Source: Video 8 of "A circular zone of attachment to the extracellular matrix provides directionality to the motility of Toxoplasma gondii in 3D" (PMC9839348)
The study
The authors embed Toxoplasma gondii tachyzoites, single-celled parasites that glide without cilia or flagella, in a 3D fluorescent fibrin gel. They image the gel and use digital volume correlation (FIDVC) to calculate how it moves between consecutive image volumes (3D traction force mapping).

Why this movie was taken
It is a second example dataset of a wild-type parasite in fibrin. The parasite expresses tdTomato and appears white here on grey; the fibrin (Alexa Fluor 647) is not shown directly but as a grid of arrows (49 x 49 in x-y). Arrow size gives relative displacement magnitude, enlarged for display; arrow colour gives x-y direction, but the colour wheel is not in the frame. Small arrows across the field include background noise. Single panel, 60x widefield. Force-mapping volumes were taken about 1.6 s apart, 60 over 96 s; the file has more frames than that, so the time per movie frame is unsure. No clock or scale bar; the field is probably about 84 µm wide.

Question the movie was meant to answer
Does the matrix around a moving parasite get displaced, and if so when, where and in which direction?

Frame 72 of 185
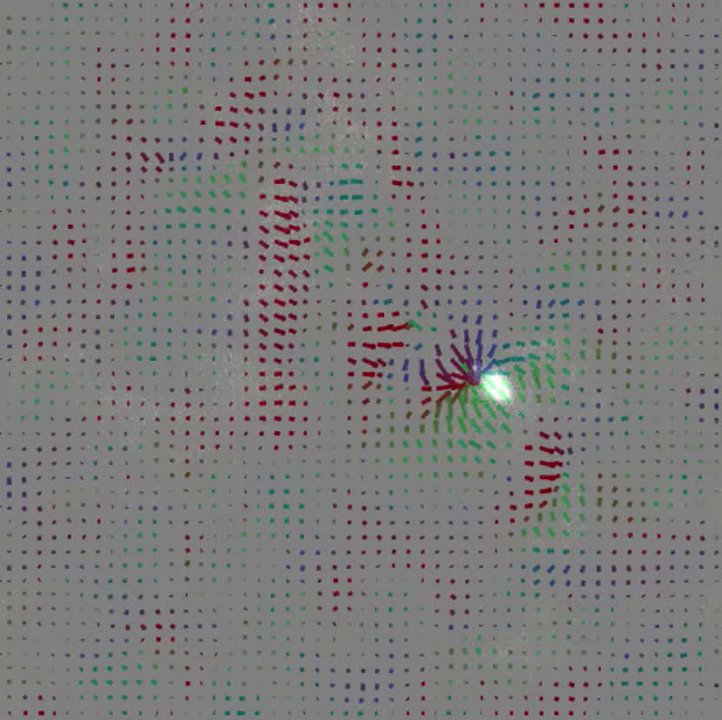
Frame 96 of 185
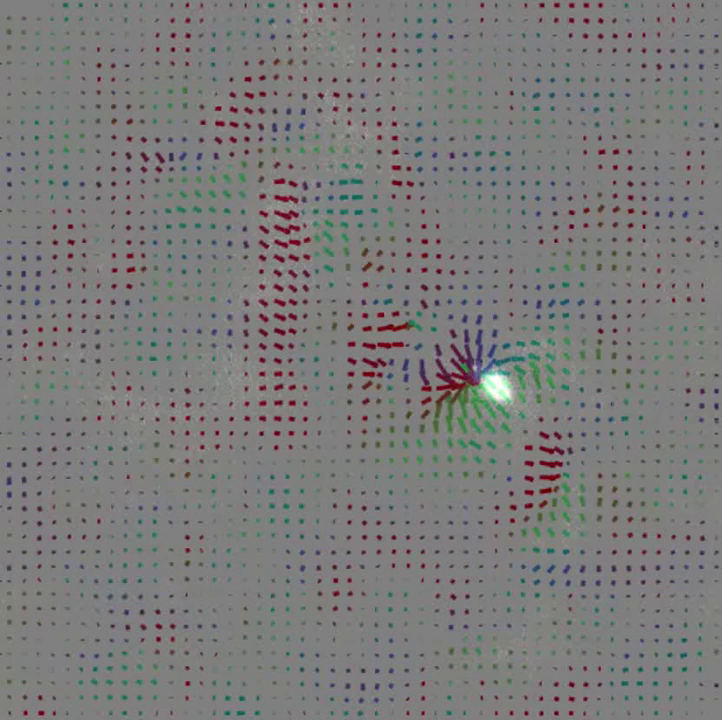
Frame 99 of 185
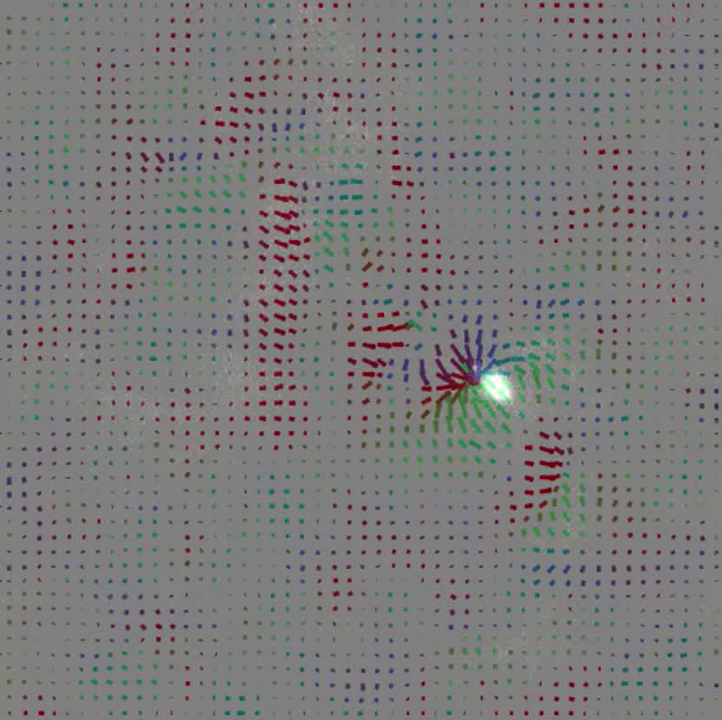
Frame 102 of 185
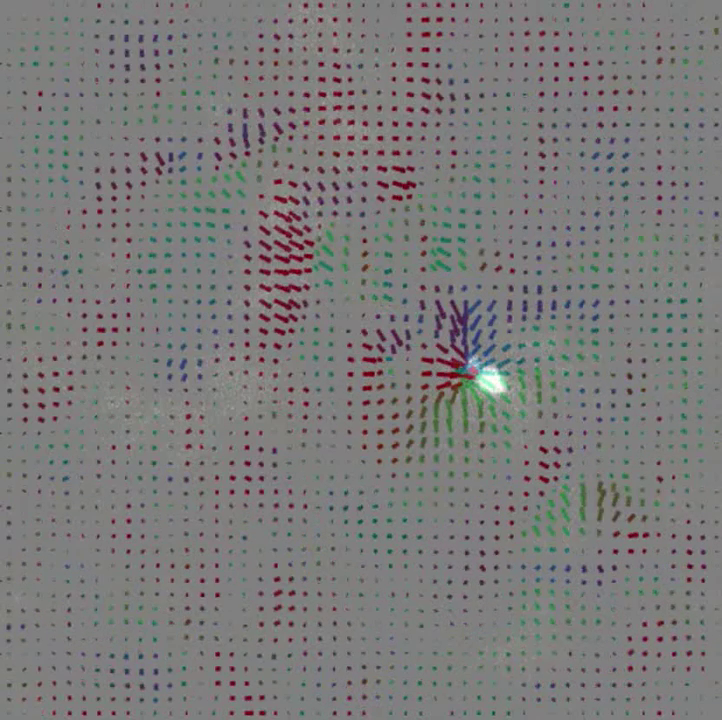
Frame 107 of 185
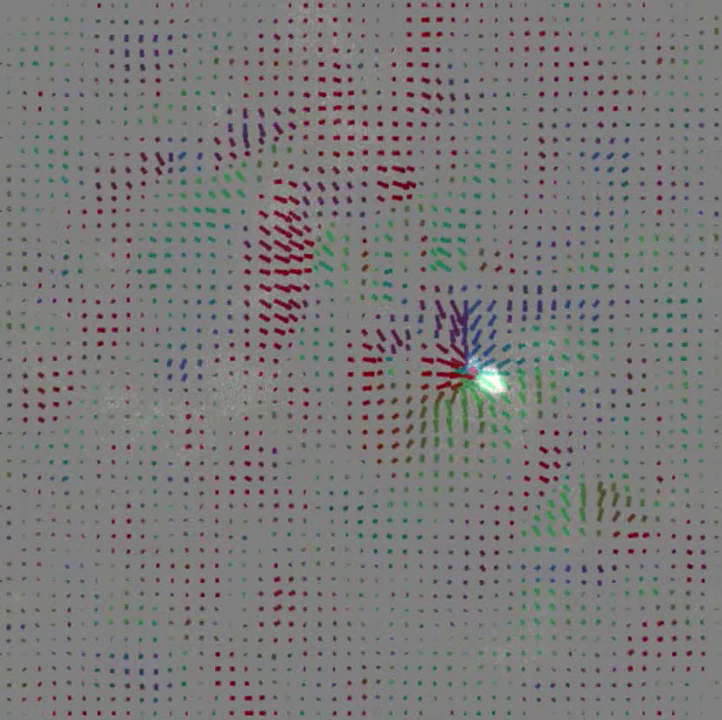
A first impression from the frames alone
The pull site and a waist in the cell both stay fixed to the gel while the body passes from one lobe to the other. Seen: the convergence stays within about one arrow spacing while the cell advances. A dim front piece lies at this site at 102. By 132 the cell has two bright lobes with a waist near the site, and from 159 the front lobe is larger and the rear one smaller. Inference: the cell threads through a ring-like constriction fixed to the matrix, and the inward pull acts at that ring. This would link a local body constriction to local traction. Arrows cover the waist, widefield z-blur is present and rotation could alter the outline.

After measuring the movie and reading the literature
Parasite squeezes through a fixed pulling site
In one moving parasite the gel is pulled towards a spot that barely moves, and the body narrows close to that spot, but this is the source paper's own main result and this very dataset is its Figure 4D.

What could not be shown comes first. The raw image stacks are not in this file, so the ring shape, the lobe volumes and a registration to gel landmarks are untested. The waist is robust in only one of six maps, and it is absent in the last, where the first reader's account needs it.

The movie shows one Toxoplasma parasite gliding through fibrin, as six displacement maps each held for many frames. In four of the six, the strongest convergence in the whole field lies beside the cell; in the first and last, only weak sinks away from the cell remain. From the third to the fifth map the convergence stays within about 1 µm, less than one arrow spacing, while the cell centre advances about 2 µm. A cruder line-crossing estimate did drift, by about 22 px, but it ignores arrow direction and misses the visible convergence. In the last map the cell has advanced 3.2 µm, but there is no local sink left to measure.

In the fourth map a dim front piece lies ahead of the body, but the narrowing appears in two of six settings. In the fifth, two lobes appear in all six, though their split varies. In the last, the front is wider but the outline is no more waisted than at the start. Waist and convergence are about 1 µm apart, which the grid cannot resolve.

Video 7, a second parasite, shows three clear pulls. After one of them the gel moves outward within one arrow spacing of the earlier pull site while the cell has moved on; after another the release is less well placed. By eye, a waist stays nearly still in brightfield Video 3 and none is seen in a TgMIC2 knockout; automatic tracking of both failed.

The best explanation is an attachment zone through which the parasite pulls itself. The inward direction argues against a passive squeeze through a pore. That the zone is a ring, and what it is made of, is not tested here.

All this is in the source paper. It states that the constriction is stationary in the matrix and that the vectors point towards it; Figure 4D is this dataset with the constriction marked. It counts the pulls (25 constrictions), follows constrictions backwards along the body (24 constrictions) and shows their absence in knockouts. The nearest other paper opened describes constriction at a ring junction in host-cell invasion (PMC6893294). Nothing of substance is left as new, so the score is low.

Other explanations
1. Passive squeeze through a gel pore. For: the waist is near a fixed gel site. Against: gel moves inward in 4 of 4 maps with signal (B-E); the paper makes the same argument. About 5%.

2. Arrow overlay, defocus or rotation makes the waist. For: arrows cross the cell, D depends on threshold (2 of 6 settings), F has none. Against: E survives 6 of 6 settings, and Figure 4D and Video 3 show a waist. About 6% for E; likely for any waist read in F.

3. Sink and waist travel with the tip. For: the grid is coarse and the D-E cell movement is only about 5 px (0.6 µm). Against: the sink does not follow the 17 px cell movement from C to E. About 4%.

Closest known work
PMC9839348 (source, opened): same dataset, same claim, many more cells. Left as new: nothing of substance; only that I saw no numerical sink-against-waist track for Video 8 in the passages read.

PMC6893294 (opened), the nearest other paper: the Toxoplasma body and nucleus constrict at a ring junction during host-cell invasion, with an F-actin ring in 76% of cases. Same: passage through a ring with traction. Differs: host-cell entry, no gel and no displacement map.

PMC5101828 (abstract only): movement through a ring-like junction during invasion.

PMC5242020 (opened at matching passages): attachment and actomyosin in gliding; no gel constriction found.

PMC11934331 (opened): no match for 'constriction'.

The source cites stationary annular constrictions in Plasmodium ookinetes; those papers were not opened.

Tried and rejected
Least-squares crossing of arrow lines gave (478,359), (463,365), (461,356), (444,366) for B-E, a drift of about 22 px from C to E, which would speak against a fixed site. I set it aside because it ignores arrow sign, depends on distant curved arrows, lies well away from the convergence visible in the arrows, and cell-side arrows are lost; signed divergence matches the visible convergence and, in Video 7, finds both pull and release. Single-threshold widths were replaced by six settings, which removed a waist in F and weakened D. Automatic outlines in Videos 3 and 12 broke up or merged with the frame (areas jump from 185 to 5150 px), so no number from them is used. The inward fraction was dropped as a stand-alone test because quiet maps also score high.

